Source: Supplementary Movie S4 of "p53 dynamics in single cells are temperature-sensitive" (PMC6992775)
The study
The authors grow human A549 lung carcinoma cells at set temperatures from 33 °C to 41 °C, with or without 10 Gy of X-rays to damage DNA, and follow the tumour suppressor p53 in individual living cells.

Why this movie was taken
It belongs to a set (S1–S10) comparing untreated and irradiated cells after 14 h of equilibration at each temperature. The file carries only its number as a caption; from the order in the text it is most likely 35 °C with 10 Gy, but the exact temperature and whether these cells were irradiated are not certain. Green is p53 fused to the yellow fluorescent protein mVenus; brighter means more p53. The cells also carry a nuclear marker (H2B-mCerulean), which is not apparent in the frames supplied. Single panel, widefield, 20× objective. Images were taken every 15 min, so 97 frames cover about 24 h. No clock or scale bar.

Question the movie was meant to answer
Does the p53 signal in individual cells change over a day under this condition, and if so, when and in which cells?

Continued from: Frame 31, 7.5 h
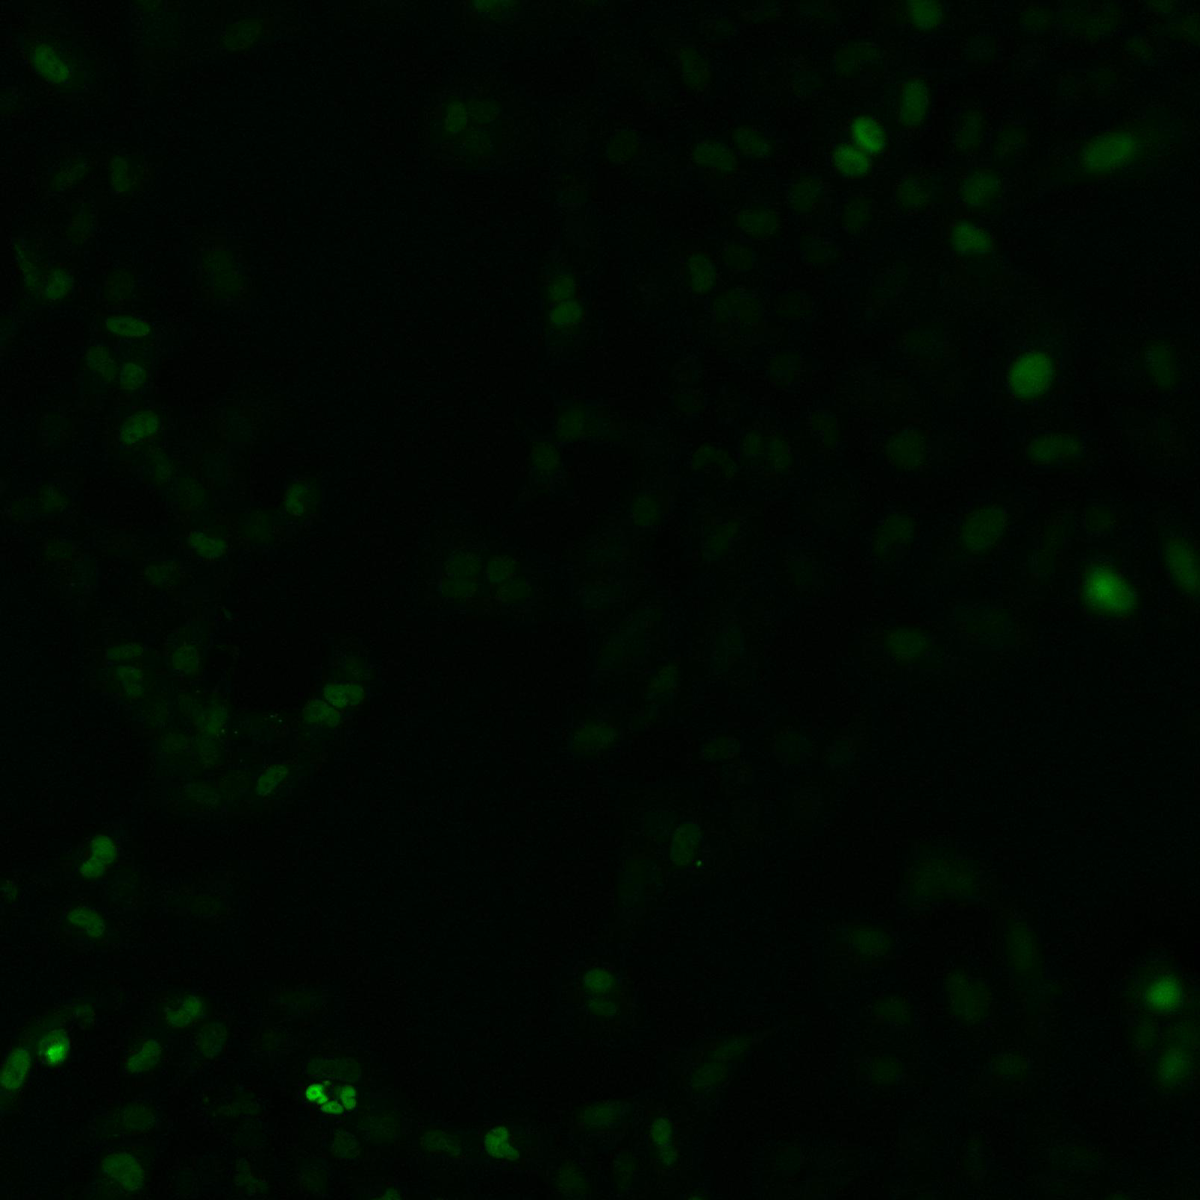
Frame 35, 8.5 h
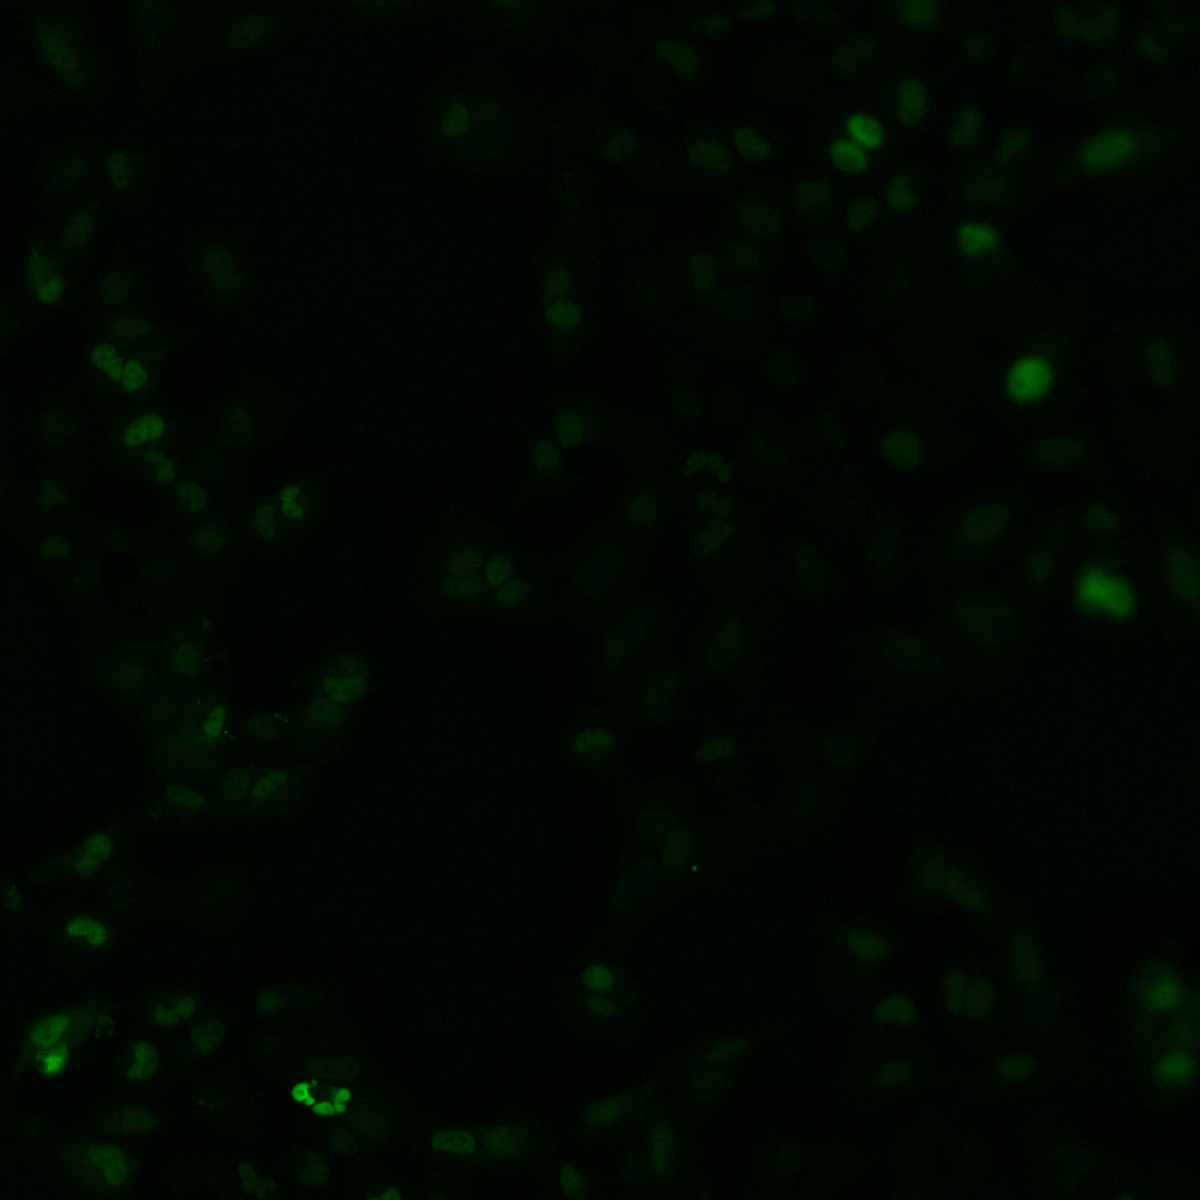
The second p53 pulse reaches its crest across the population at about 8.0 h, roughly five hours after the first. It is lower and looser than the first: as many followed nuclei lose p53 as gain it over this hour, because some cells are already past their peak while others still climb. In the left-hand chain, a close pair near the top and small lobed nuclei below it gain p53, but the elongated nucleus just above the pair fades. Two nuclei in the lower chain fade by 8.0 h while one nearby brightens. Several right-hand nuclei decline, as does the upper-left one, though softer focus there may exaggerate the loss. Local differences in damage signalling and MDM2 would spread the timing in this way. The bright sisters remain high, although the lower one has slipped to about half its starting level.

A living neighbour moves toward the dying cell, bringing its nucleus alongside by 8.0 h. It could be clearing debris or simply migrating past; no engulfment is visible.

The ring of bright lobes in the bottom row persists for the whole hour, with only small rearrangements. Lobed nuclei elsewhere, including a crescent-shaped one in the central cluster, could reflect faulty earlier divisions, which would fit DNA damage without proving irradiation.

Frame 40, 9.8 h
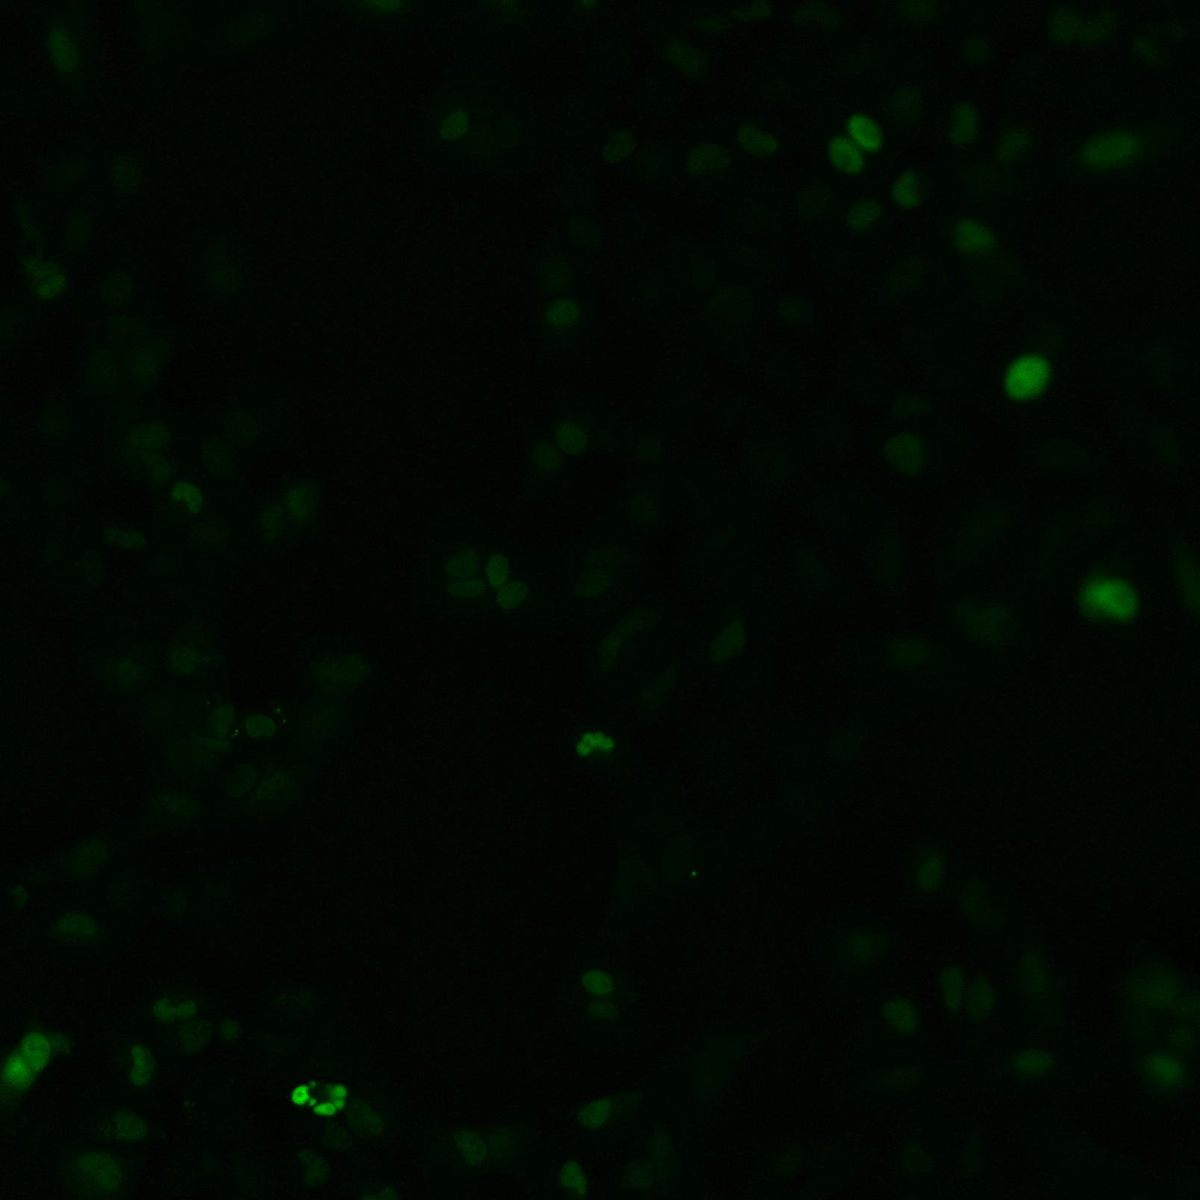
P53 is falling on the far side of the second pulse, most clearly through the left-hand side. In the left-hand chain, the close pair near the top has faded by about 9.2 h and the cells just below follow, while a lobed nucleus lower down keeps its signal. The bean-shaped nucleus near the lower-left edge and its upper neighbour also decline. MDM2-driven degradation is probably outpacing synthesis again. These nuclei also blur together, but a nucleus that loses p53 loses its outline in this reporter too, so defocus need not be the main cause. Other cells run against the trend: the central four-nucleus group gains p53, and the rounded upper-right cell continues its climb.

In one cell beside the central gap, the nucleus shows distinct lobes from about 8.8 h and brightens steadily to 9.8 h. Its outline was already lobed at 6.2 h, so rising p53 or better focus in a misshapen nucleus explains this at least as well as fragmentation.

The neighbour that reached the dying round cell extends a process past the remnant by about 9.2 h, and by 9.8 h the remnant lies within or over its cell body. This would fit engulfment, though overlap in widefield cannot be excluded. The bright ring in the bottom row persists almost unchanged.

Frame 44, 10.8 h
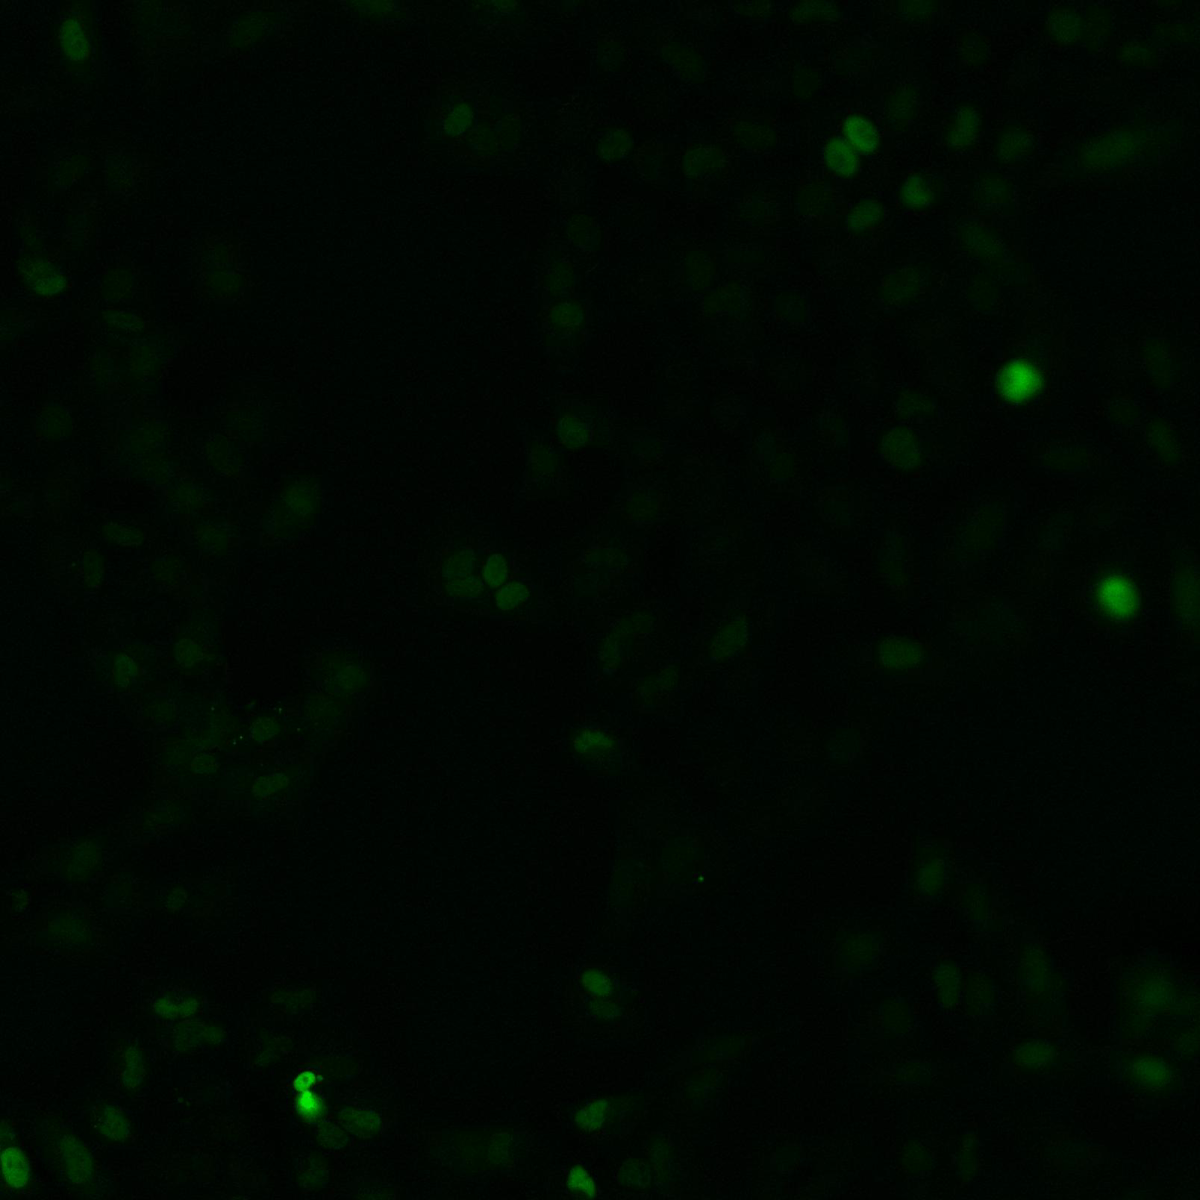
P53 reaches its second low point at about 10.0 to 10.2 h, and the balance then tips toward gains: 43% of followed nuclei rise over this hour and 24% fall. Neighbours still differ. Among the upper-right cells, an elongated bright nucleus and another above the upper rounded cell lose much of their signal, as does one left of the bright sisters. An isolated nucleus left of the lower rounded cell instead gains p53 from about 10.5 h, and nuclei in the left-hand chain begin to regain definition. Renewed damage signalling after MDM2 declines could explain the turn, and local differences the spread. The sisters stay comparatively high.

In the bottom row, the smaller lobes of the bright ring vanish between 9.8 and 10.0 h and a smooth, intense body appears, while the original bright lobed nucleus remains beside it as a hollow body. This abrupt contraction fits death of the neighbouring cell, or of one part of a multinucleate cell.

The remnant of the dying round cell is no longer separate by 10.2 h. The neighbour that overlay it moves off toward the lower-left edge, which strengthens the case that it engulfed or carried the debris, without proving it. The lobed nucleus by the central gap dims and flattens, so early apoptosis there is unlikely.

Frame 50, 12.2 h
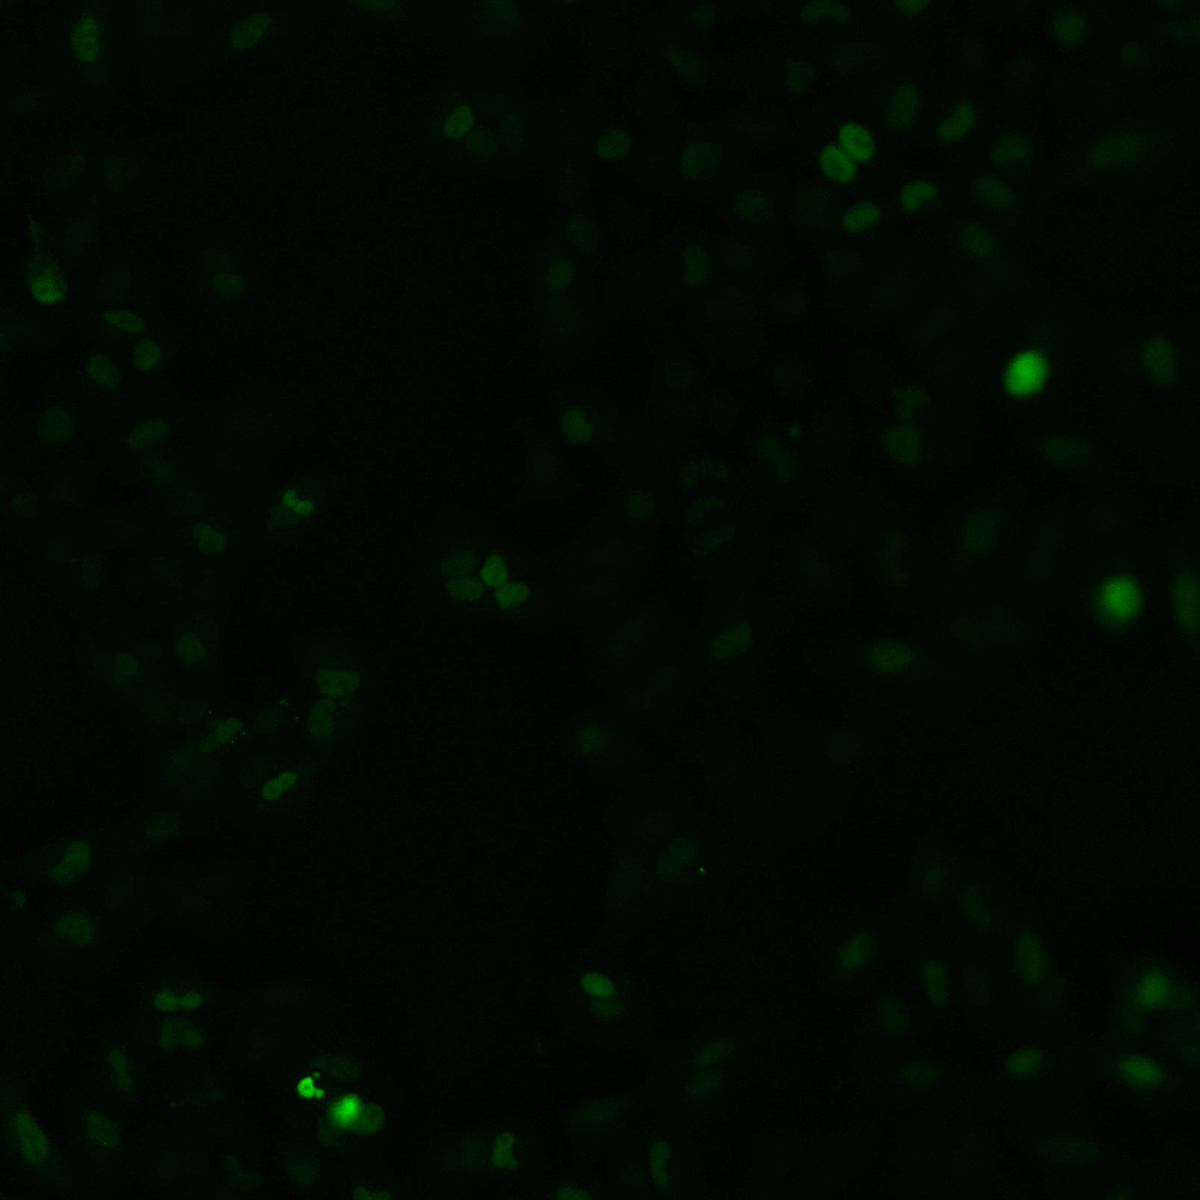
P53 is rising for a third time across much of the population, with about twice as many followed nuclei gaining as losing. The rise is clearest in the left-hand chain: in its lower part a bilobed nucleus brightens from about 11.5 h, and the two nuclei above it emerge gradually by 12.0 h. Renewed damage signalling after MDM2 falls could explain this, and the roughly five-hour spacing from the previous rise fits feedback pulsing better than a chance focus shift. p53 also rises in a nucleus near the right edge, while the elongated upper-right nucleus keeps fading.

The bright sisters change in opposite directions. The upper one falls to little more than half its level at 9 h, while the lower one, which had sagged, climbs back, so the pair now looks matched without being in phase.

The lobed nucleus beside the central gap dims and loses its outline, mostly by about 11.2 h; the cell may be degrading p53 or lifting out of focus.

In the bottom row, the smooth body separates from the hollow one and settles beside a neighbouring nucleus, which supports two separate dead remnants. Many living nuclei are bilobed or multilobed, consistent with failed divisions after DNA damage, but not proof of irradiation.

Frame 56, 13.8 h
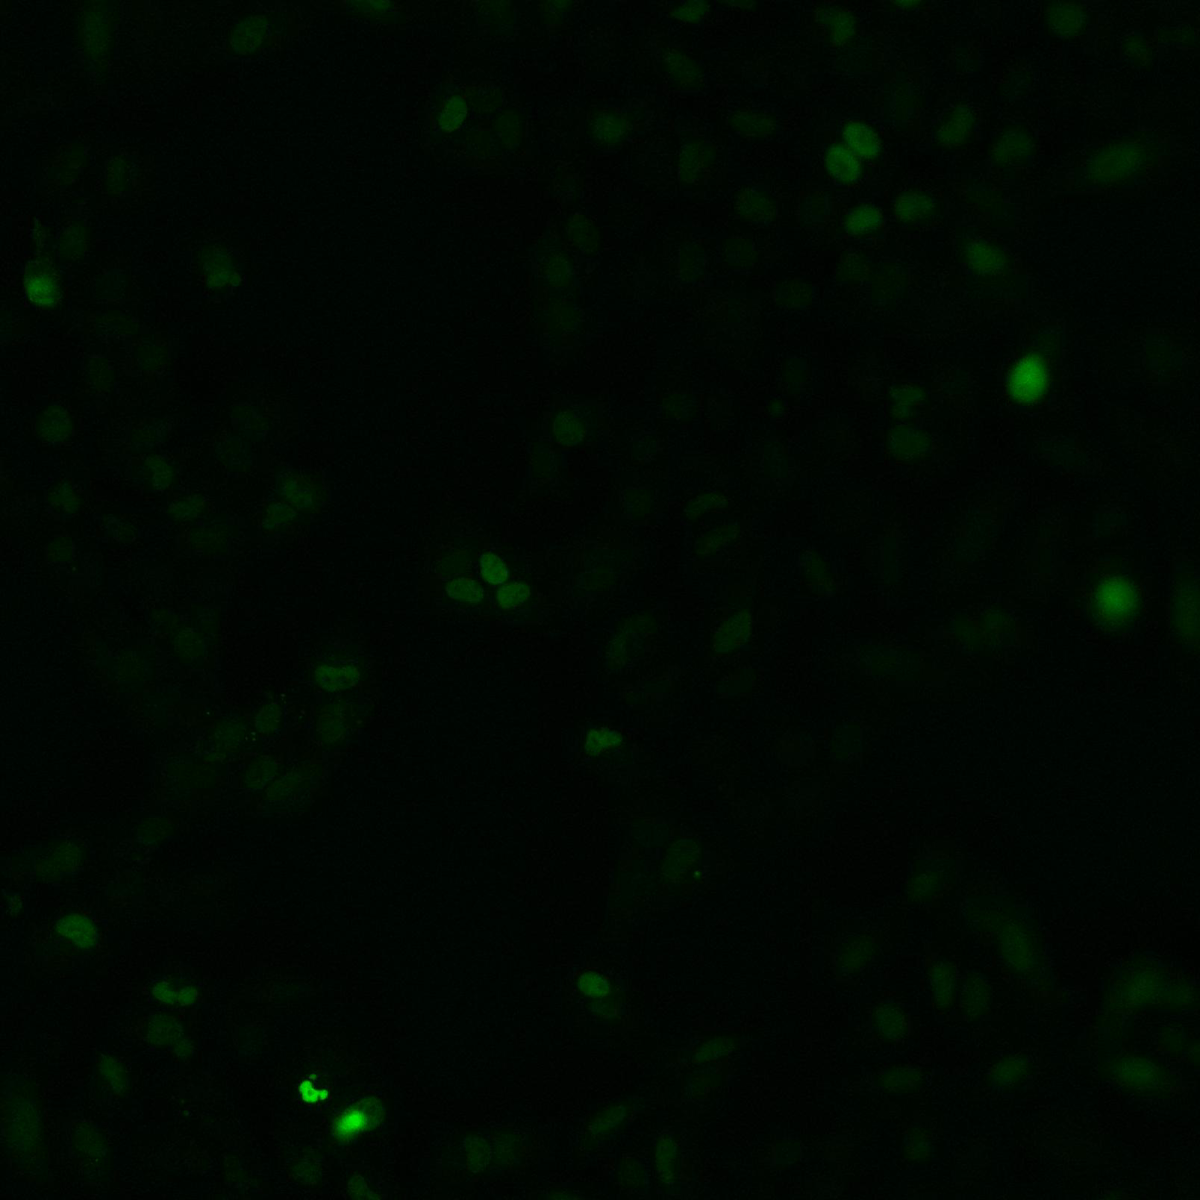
The third p53 pulse crests at about 12.8 h and then begins to fall, most visibly in the left-hand chain, while a few cells start new rises. Beside the upper rounded cell, the right-edge nucleus that had been gaining p53 fades gradually and is almost gone by 13.5 h; the elongated nucleus below it fades sooner. Both upper and lower parts of the left-hand chain also decline. Meanwhile p53 builds in a nucleus below the bright sisters, and the long upper-right nucleus reverses its earlier fading modestly. MDM2-driven removal probably dominates in the first group and renewed synthesis and stabilisation in the second. The sisters remain high.

The lobed nucleus beside the central gap reappears sharply by 13.2 h, so it survived. Refocusing or a new p53 rise could both restore its outline.

In an isolated pair to the right of the upper left-hand chain, the lower nucleus is a smooth oval at 13.5 h and irregular with a bright projection at 13.8 h, probably the start of nuclear fragmentation.

In the bottom row, the hollow remnant becomes a cluster of small beads, resembling apoptotic bodies. The smooth body now shares an oval outline with the neighbouring nucleus, either overlapping it or perhaps being engulfed.

